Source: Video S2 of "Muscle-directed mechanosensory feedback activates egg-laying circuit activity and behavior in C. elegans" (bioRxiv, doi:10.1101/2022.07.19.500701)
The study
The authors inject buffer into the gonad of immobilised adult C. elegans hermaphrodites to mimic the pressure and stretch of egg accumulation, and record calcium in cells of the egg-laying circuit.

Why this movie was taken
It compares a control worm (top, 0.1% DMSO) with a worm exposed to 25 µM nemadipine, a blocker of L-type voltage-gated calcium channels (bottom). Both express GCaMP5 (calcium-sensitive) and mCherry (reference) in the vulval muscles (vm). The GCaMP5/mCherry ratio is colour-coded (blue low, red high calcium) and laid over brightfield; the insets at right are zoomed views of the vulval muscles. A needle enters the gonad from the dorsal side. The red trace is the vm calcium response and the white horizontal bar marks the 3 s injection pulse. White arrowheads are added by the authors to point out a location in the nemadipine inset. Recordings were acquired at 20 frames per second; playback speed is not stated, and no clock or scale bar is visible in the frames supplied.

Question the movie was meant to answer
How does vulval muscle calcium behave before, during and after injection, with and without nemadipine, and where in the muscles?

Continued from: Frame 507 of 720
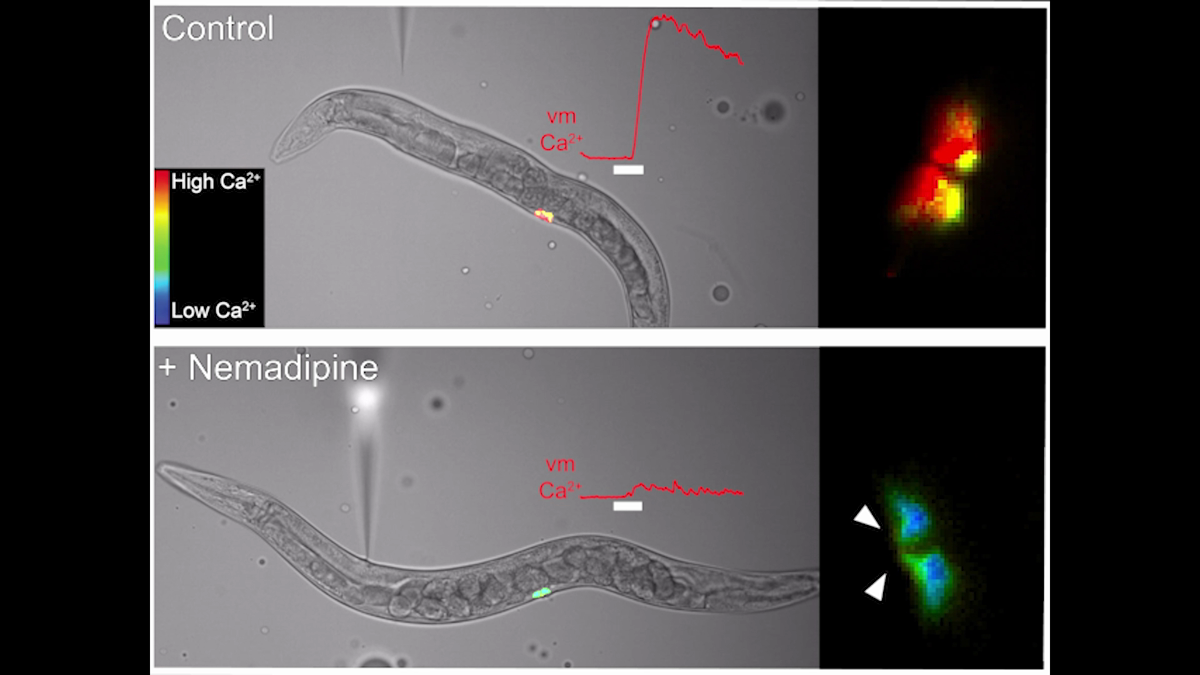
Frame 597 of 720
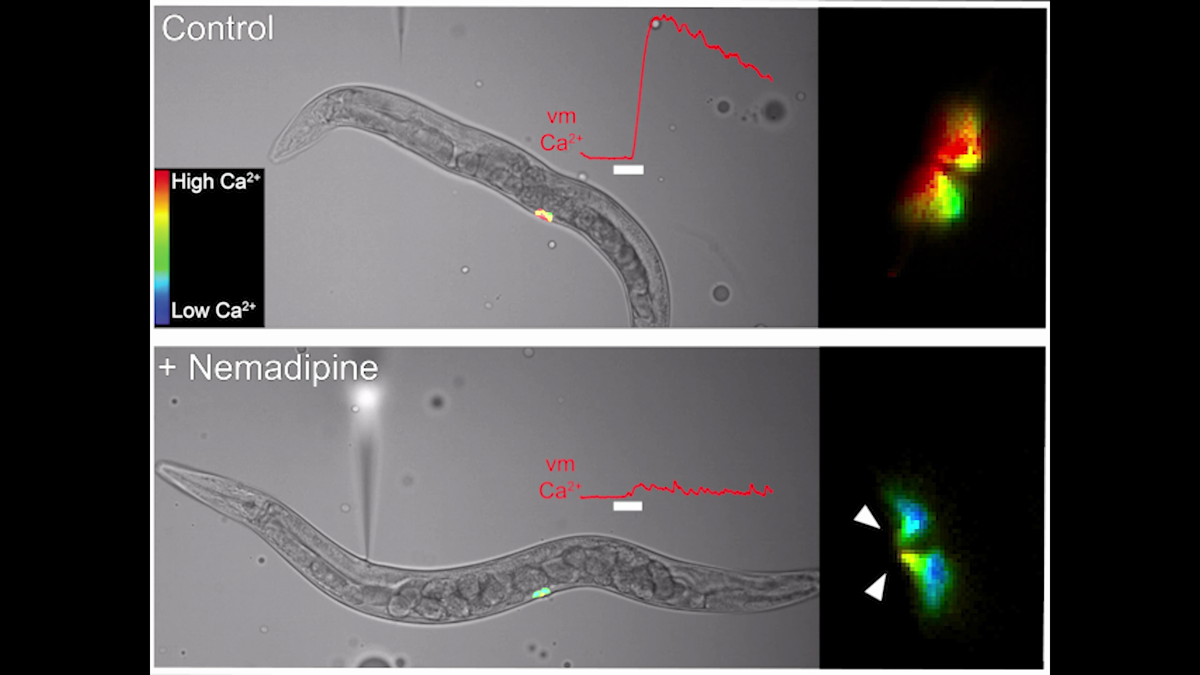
The nemadipine-treated muscles keep firing local calcium transients about 17 s after the pulse ended, and the two sets fire in sequence, together and singly. One vulval tip rises first, then the opposite tip rises more strongly about 0.6 s later as the first fades. Both subside, then about 2 s after that second peak both tips are up together. One fades from there, while the other fires again by itself about 0.8 s later and is still high. This looks like two local sites that share drive or weak coupling only some of the time, though coincidence is possible. The muscle bodies warm faintly at most and the far ends stay low, so the trace makes only two small spikes, from the strongest single-tip event and the joint one. Calcium still starts at the vulval ends but is not amplified along the cells.

The control muscles continue to wind down, to roughly 45% below peak. Both sets now cool along the same flank while the opposite flank stays near saturation. The decline keeps roughly its earlier pace after the needle left, so sudden pressure loss through the puncture is unlikely to be driving it. Neither worm visibly lays an egg.

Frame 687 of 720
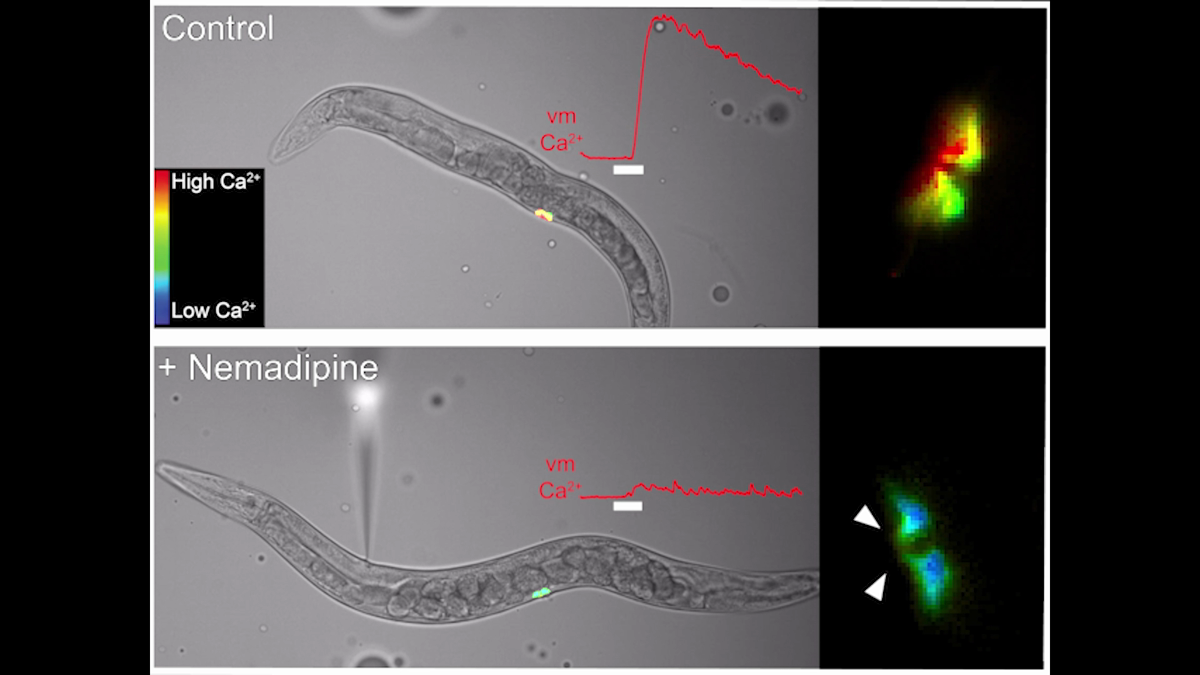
The control muscles are still winding down smoothly, with a little under half of their peak calcium rise left about 20 s after the pulse ended, and continued calcium entry probably sustains it. The vulval junction and one flank stay near saturation while the opposite flank keeps cooling. In the treated worm, local transients fall halfway in about half a second on the same reporter, so GCaMP5 can report much faster falls. That argues against slow clearance or a slow sensor alone setting the control's decline; L-type entry that slowly wanes, through easing stretch or inactivation, fits better, although diffusion away from a small site would also speed a local fall.

The nemadipine-treated muscles are nearly quiet for almost 2 s, with only a faint rise in one tip, then the opposite vulval tip fires and begins to fade before the first tip rises about 0.5 s later. Bodies and far ends stay low and the trace only ripples. Initiation at the vulval ends thus persists, while whole-cell amplification appears to need L-type channels. No egg emerges from either worm.

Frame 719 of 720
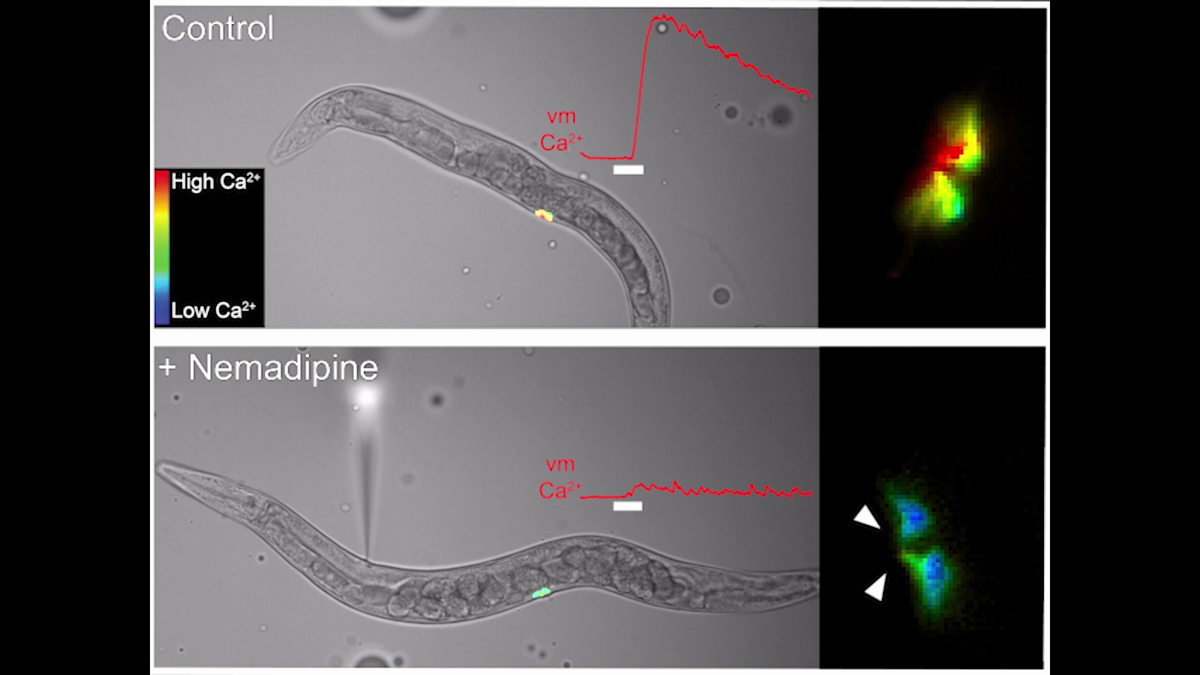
The nemadipine-treated muscles fire one more local transient as the record ends, again in one set only. After the last rise in one tip subsides, the opposite vulval tip jumps to the upper part of the scale in about 0.25 s, then falls halfway over about 0.5 s. This fast onset and slower decay suggest abrupt calcium entry or release followed by clearance and diffusion. A faint rise along the adjacent flank fits short-range spread, but the muscle centre and far end stay low and the trace barely moves, so there is still no regenerative step.

The control muscles continue their smooth decline to about 56% below peak, keeping high calcium at the vulval junction and one flank.

In this pair, calcium events at the vulval ends persist under nemadipine and are larger and more frequent after injection than in the quiet baseline, which held one weak event. Stretch therefore probably promotes them rather than being strictly required. Strong, sustained, shared activation probably requires L-type channels. No egg emerges, and one worm per condition cannot show variability.

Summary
Filling of the uterus excites the vulval muscles, and L-type calcium channels probably turn a local trigger into activation of the whole muscle group. Times are counted from injection onset; at 20 recorded frames per second the movie runs for 30 s, about 24 movie frames per second. Both worms' muscles are mostly quiet for the 5 s beforehand, apart from one weak transient at the vulval junction in the treated worm. Calcium begins rising about 1.2–1.5 s after onset in the treated worm and 1.7 s in the control, roughly halfway through the 3 s pulse. In the control, fluid deforms the muscles before calcium rises; one set then leads and the other joins by 2.4 s (frame 179). Both continue rising after the pulse, reach peak at about 4.5–5.5 s, hold a plateau until about 7 s, then after a small dip decline smoothly. At about 25 s, roughly 44% of the peak rise remains.

Under nemadipine, mean calcium rises only about a tenth as high, assuming the traces share a scale. Both muscle bodies rise slightly, to about a fifth of the ratio scale, and stay a little above rest. Clear transients recur at the vulval ends, the first at about 4 s and then nearly every second from 7 s to the end, each falling halfway in about 0.5 s. Neither worm visibly lays an egg.

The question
The movie answers this clearly for this pair of worms, but only partly in general. Before injection the control is quiet and the treated muscles show one weak local event (frames 1–91). During injection, control calcium rises and spreads between sets, while the treated response is a small rise in both sets, highest near the junction (frames 167–197). Afterwards, control calcium fills both sets (frames 237–327) and declines slowly (frames 417–719). The treated muscles instead show brief transients at their vulval tips (frames 237–719). L-type channels therefore appear necessary for strong, shared, sustained activation, but not for all local calcium signals. Tip events become larger and more frequent after injection, but the baseline event means stretch is not strictly required for them. One worm per condition, unequal egg loads, a short baseline and possible incomplete block limit the conclusion.

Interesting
1. Both worms respond within about half a second of each other despite very different amplitudes. Stretch sensing may therefore lie upstream of L-type amplification. Moderately sure, because muscle movement blurs the onset; vary injection pressure across many worms, with nemadipine and in egl-19 mutants, and compare latency and threshold.

2. Treated tips fire alternately, together, or repeatedly on one side. Each set may hold its own initiation site, with weak coupling or partly shared neural drive. Weak twitches elsewhere show most calcium at the ventral tips of vm1, which HSN and VC do not mainly innervate [PMC5142809], so vm1 is a candidate. Independent firing is clear here, its cause uncertain; record muscle calcium with separate vm1 and vm2 markers before and after injection, silence HSN, VC and the VA/VB inputs in turn, and disrupt vulval muscle gap junctions.

3. Control calcium peaks after flow stops, and its decline keeps its pace after the needle leaves, yet no egg emerges, although in another recording of this series eggs leave near the calcium peak. Retained stretch or persistent excitation may maintain it, while expulsion needs other conditions, such as egg position or phasic contraction. Persistence is clear, the explanation a guess; measure uterine width and vulval opening alongside calcium, and withdraw fluid at the plateau.

